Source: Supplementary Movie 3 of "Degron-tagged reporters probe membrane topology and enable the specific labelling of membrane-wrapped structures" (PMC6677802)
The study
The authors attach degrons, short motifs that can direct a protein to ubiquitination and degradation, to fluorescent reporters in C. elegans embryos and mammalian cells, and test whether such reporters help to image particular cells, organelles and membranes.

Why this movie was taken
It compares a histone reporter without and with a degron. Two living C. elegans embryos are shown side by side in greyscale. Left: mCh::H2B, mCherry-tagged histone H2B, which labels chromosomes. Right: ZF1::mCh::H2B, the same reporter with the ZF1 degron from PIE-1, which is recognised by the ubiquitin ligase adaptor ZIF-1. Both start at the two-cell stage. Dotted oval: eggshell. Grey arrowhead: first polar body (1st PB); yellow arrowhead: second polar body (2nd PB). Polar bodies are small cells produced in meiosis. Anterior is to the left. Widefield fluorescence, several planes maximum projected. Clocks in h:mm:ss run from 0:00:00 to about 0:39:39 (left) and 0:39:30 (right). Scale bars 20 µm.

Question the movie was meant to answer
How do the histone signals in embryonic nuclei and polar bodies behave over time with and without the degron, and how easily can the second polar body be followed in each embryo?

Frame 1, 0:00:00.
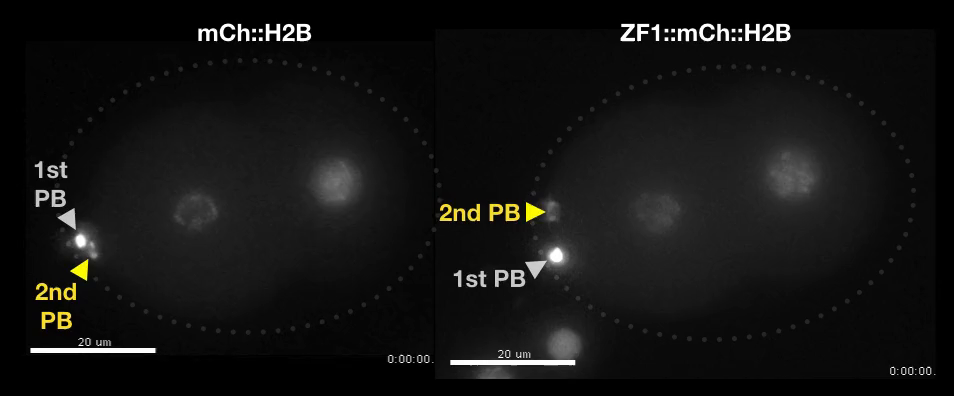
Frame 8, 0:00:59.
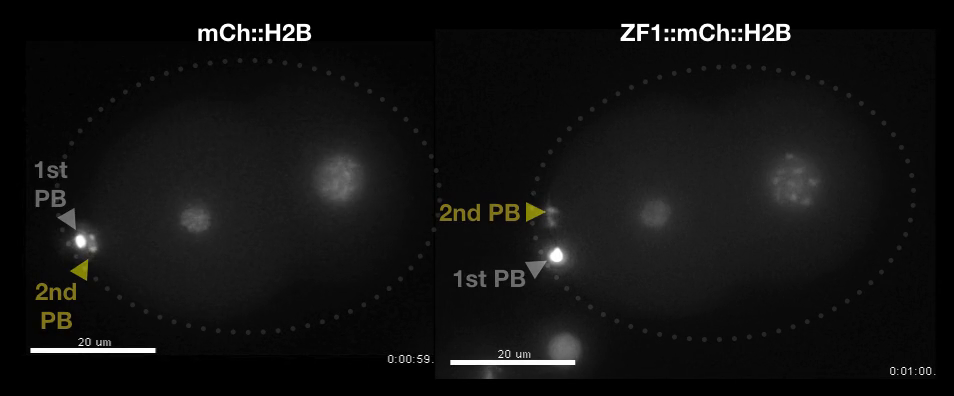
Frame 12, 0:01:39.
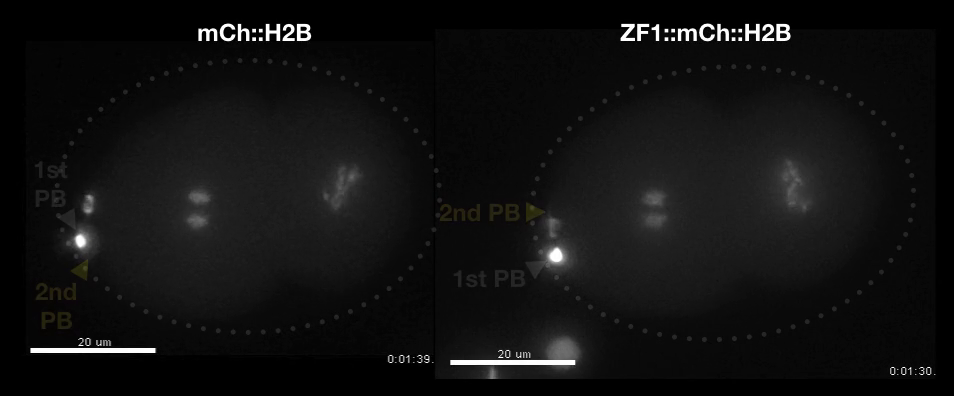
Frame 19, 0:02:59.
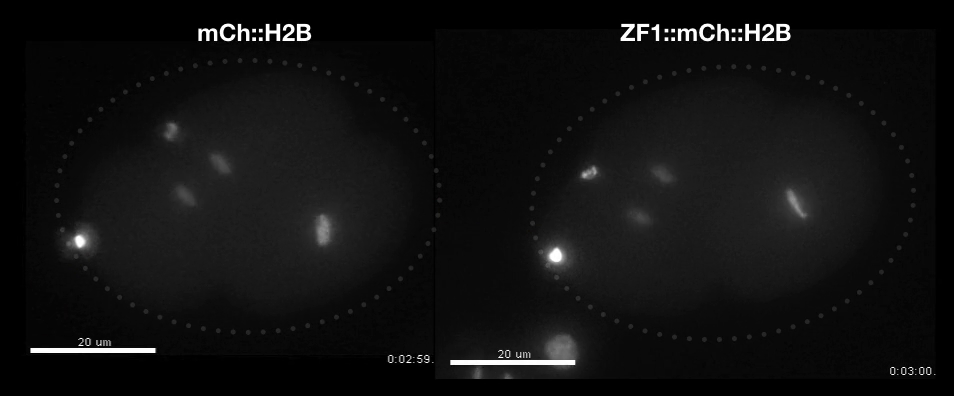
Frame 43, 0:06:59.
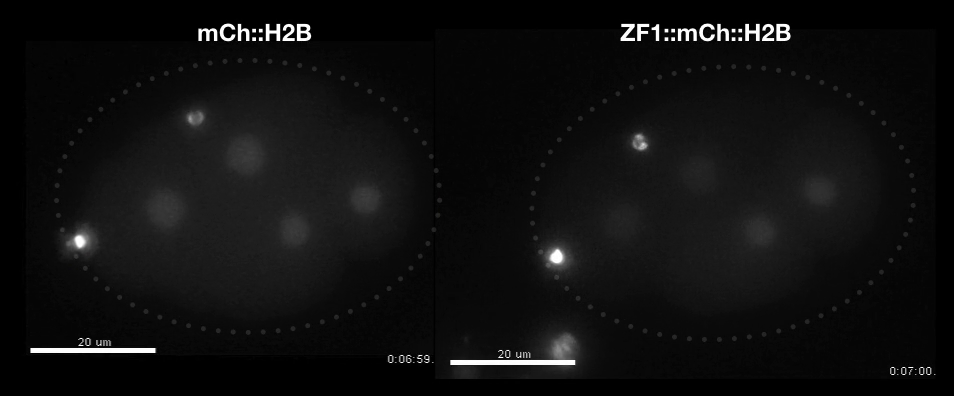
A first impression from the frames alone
The neighbour may show a late germline precursor (perhaps P4) dividing into two daughters that both keep the ZF1 histone and do not divide again for about 30 minutes. Seen: one small bright nucleus, roughly 5 µm wide, condenses and separates into two sets by about 9:30. Two similarly labelled nuclei then persist, only about 7-8 µm apart, to 39:30. Neither divides again, and they look speckled late on. The tested embryo goes through several cycles in the same period. A two-cell embryo should have larger, more widely spaced nuclei and should divide within about 20 minutes. P3 dividing into P4 and D should leave D fading. From established knowledge, P4 produces the long-quiescent Z2 and Z3. I infer that this is an older embryo with its somatic nuclei already cleared. If so, the movie contains an unplanned view of reporter protection in primordial germ cells, beyond the main embryo's stage. An arrested or damaged early embryo remains possible.

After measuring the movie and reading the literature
Neighbour embryo may show germ cell precursor dividing
In one partly visible neighbouring worm embryo, one bright nucleus divides into two similar nuclei that keep the degradable histone tag and do not divide again in the 30 minutes filmed; they may be the two founder cells of the germ line, but this one cropped view cannot prove it.

First, what is missing. The neighbour cannot be staged: there is no full field, no brightfield, no P-granule marker and no second embryo. One premise of the first reader also failed. He argued that a D cell would fade, but in Movie 1 the cell I take to be D keeps the membrane ZF1 reporter until it divides about 30 min after birth.

What is seen is one division in one neighbouring embryo. A bright nucleus condenses, forms a plate at 9:00 and has two sets at 9:30. Two of two daughters are still labelled and none has divided at 39:30, a watch of 30 min. One holds its signal; the other loses about 27% from 23 min onward. Printed sizes need caution, as the movie's bar makes the eggshell about 62 um long against about 49 um in Fig. 5.

Worm germ cells come from a lineage, P1 to P4, in which each division but the last gives one somatic daughter; P4 divides once, symmetrically, into Z2 and Z3, which arrest. Does the pair fit? Two measurements say yes. In the main embryo the unequal sisters C and P3 start alike, yet C soon falls to 0.25-0.35 of P3; the neighbour's pair stays at 0.67-0.87. And a labelled cell at the crop edge, not noted before, divides 7 min earlier with a plate too bright for C beside P3, but acceptable for D beside P4.

Several measurements go the other way. The mother nucleus is no smaller than main P3. The dimmer daughter is on average larger, declines late, and at the end shrinks and becomes textured, as a D cell entering prophase might; better focus could explain the texture but not simply the decline. The mother's total signal is twice that of main P3, unexplained. I therefore put P4 giving Z2 and Z3 at about 0.55 and P3 giving P4 and D at about 0.28.

The source paper already states that ZF1 reporters persist in the germ line. Fig. 5 shows what appears to be the neighbour only as bright bodies at its margin. Fig. S4 was read by legend only. What could be new is small: one unproven example of a ZF1 histone carried through the P4 division, where PIE-1 itself is reported to be lost. Why the two would differ is untested. An hour of full-field imaging with a P-granule marker would decide it.

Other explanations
P3 dividing into P4 and D: about 0.28. FOR: in Movie 1 D stays labelled and takes about 30 min to divide, so two labelled undivided nuclei for 30 min do not separate this from Z2/Z3; mother nucleus matches main P3 in size; D2 is on average larger and dimmer, and its late loss, shrinkage (26-27 to 23.6 px) and rising texture (CV 0.05 to 0.11) could be D fading and entering prophase. The early cell would then be C, and in the main embryo C enters mitosis before P3, so timing permits it. AGAINST: brightness of the early plate; near-equal final sizes; C/P3 control. The size and texture change could also be D2 coming into focus, though its falling signal does not fit that simply.
P2 dividing into C and P3, early cell EMS: about 0.04. FOR: EMS plate/P2 brightness ratio (about 1.6) resembles the early cell. AGAINST: 7-min gap versus about 4 min in the main embryo; C should fade and re-enter mitosis in about 17 min.
Arrested or damaged embryo: about 0.08. FOR: no further division. AGAINST: orderly mitosis, round intact nuclei, early cell's daughters dim. The Methods exclusion of arrested embryos concerns analysed embryos, not neighbours.
Somatic pair or other: about 0.05.
Artefact of bleaching, repeats or saturation: not supported; daughters are unsaturated, D1 is flat and repeats are display timing.

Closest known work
Nearest: PMC6677802 (source; opened by keyword). Same: this reporter persists in germline nuclei. Differs: no P4 division described in the passages read.
PMC6288838 (opened by keyword): P4 divides symmetrically into Z2/Z3; PIE-1 is degraded there around the 100-cell stage; ZIF-1 system inactive in the P lineage. Differs: PIE-1::GFP, not a ZF1 histone.
PMC3146070 (opened by keyword): symmetric P4 division, G2 arrest of Z2/Z3, PIE-1 degraded quickly.
PMC7900827 (opened by keyword): P4 gives Z2/Z3 around the 100-cell stage; granule markers, no degron.
PMC11631511 (opened by keyword): PIE-1 degraded upon P4 division.
PMC5571195 (opened by keyword): defines the P3 volume ratio as D over P4, P4 smaller.
PMC9536838 (abstract opening only): PGC biology.
From memory, unchecked: ZF1-tagged proteins are stable in PGCs unless ZIF-1 is supplied.
Left as new: at most 1 unplanned, unproven example of a ZF1 histone carried through the P4 division.

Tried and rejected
D fading as a discriminator: rejected for the membrane reporter in Movie 1; not tested for H2B. Searching Movies 1, 2, 4 for Z2/Z3: Movies 2 and 4 end too early; Movie 1 ends at 90 min with an extra partition near P4, unreadable through overlapping membranes. Total brightness as a stage clock: rejected, neighbour mother about 50,000 versus about 25,000 for main P3. Set separation (33-40 px versus 41-50 px in main P2 at similar delays) suggests a smaller cell but may be foreshortened. Searches gave no usable D or P4 cycle times, so the 7-min gap is not calibrated against D-to-P4. D/P4 brightness in Movie 1 was judged by eye, not measured.

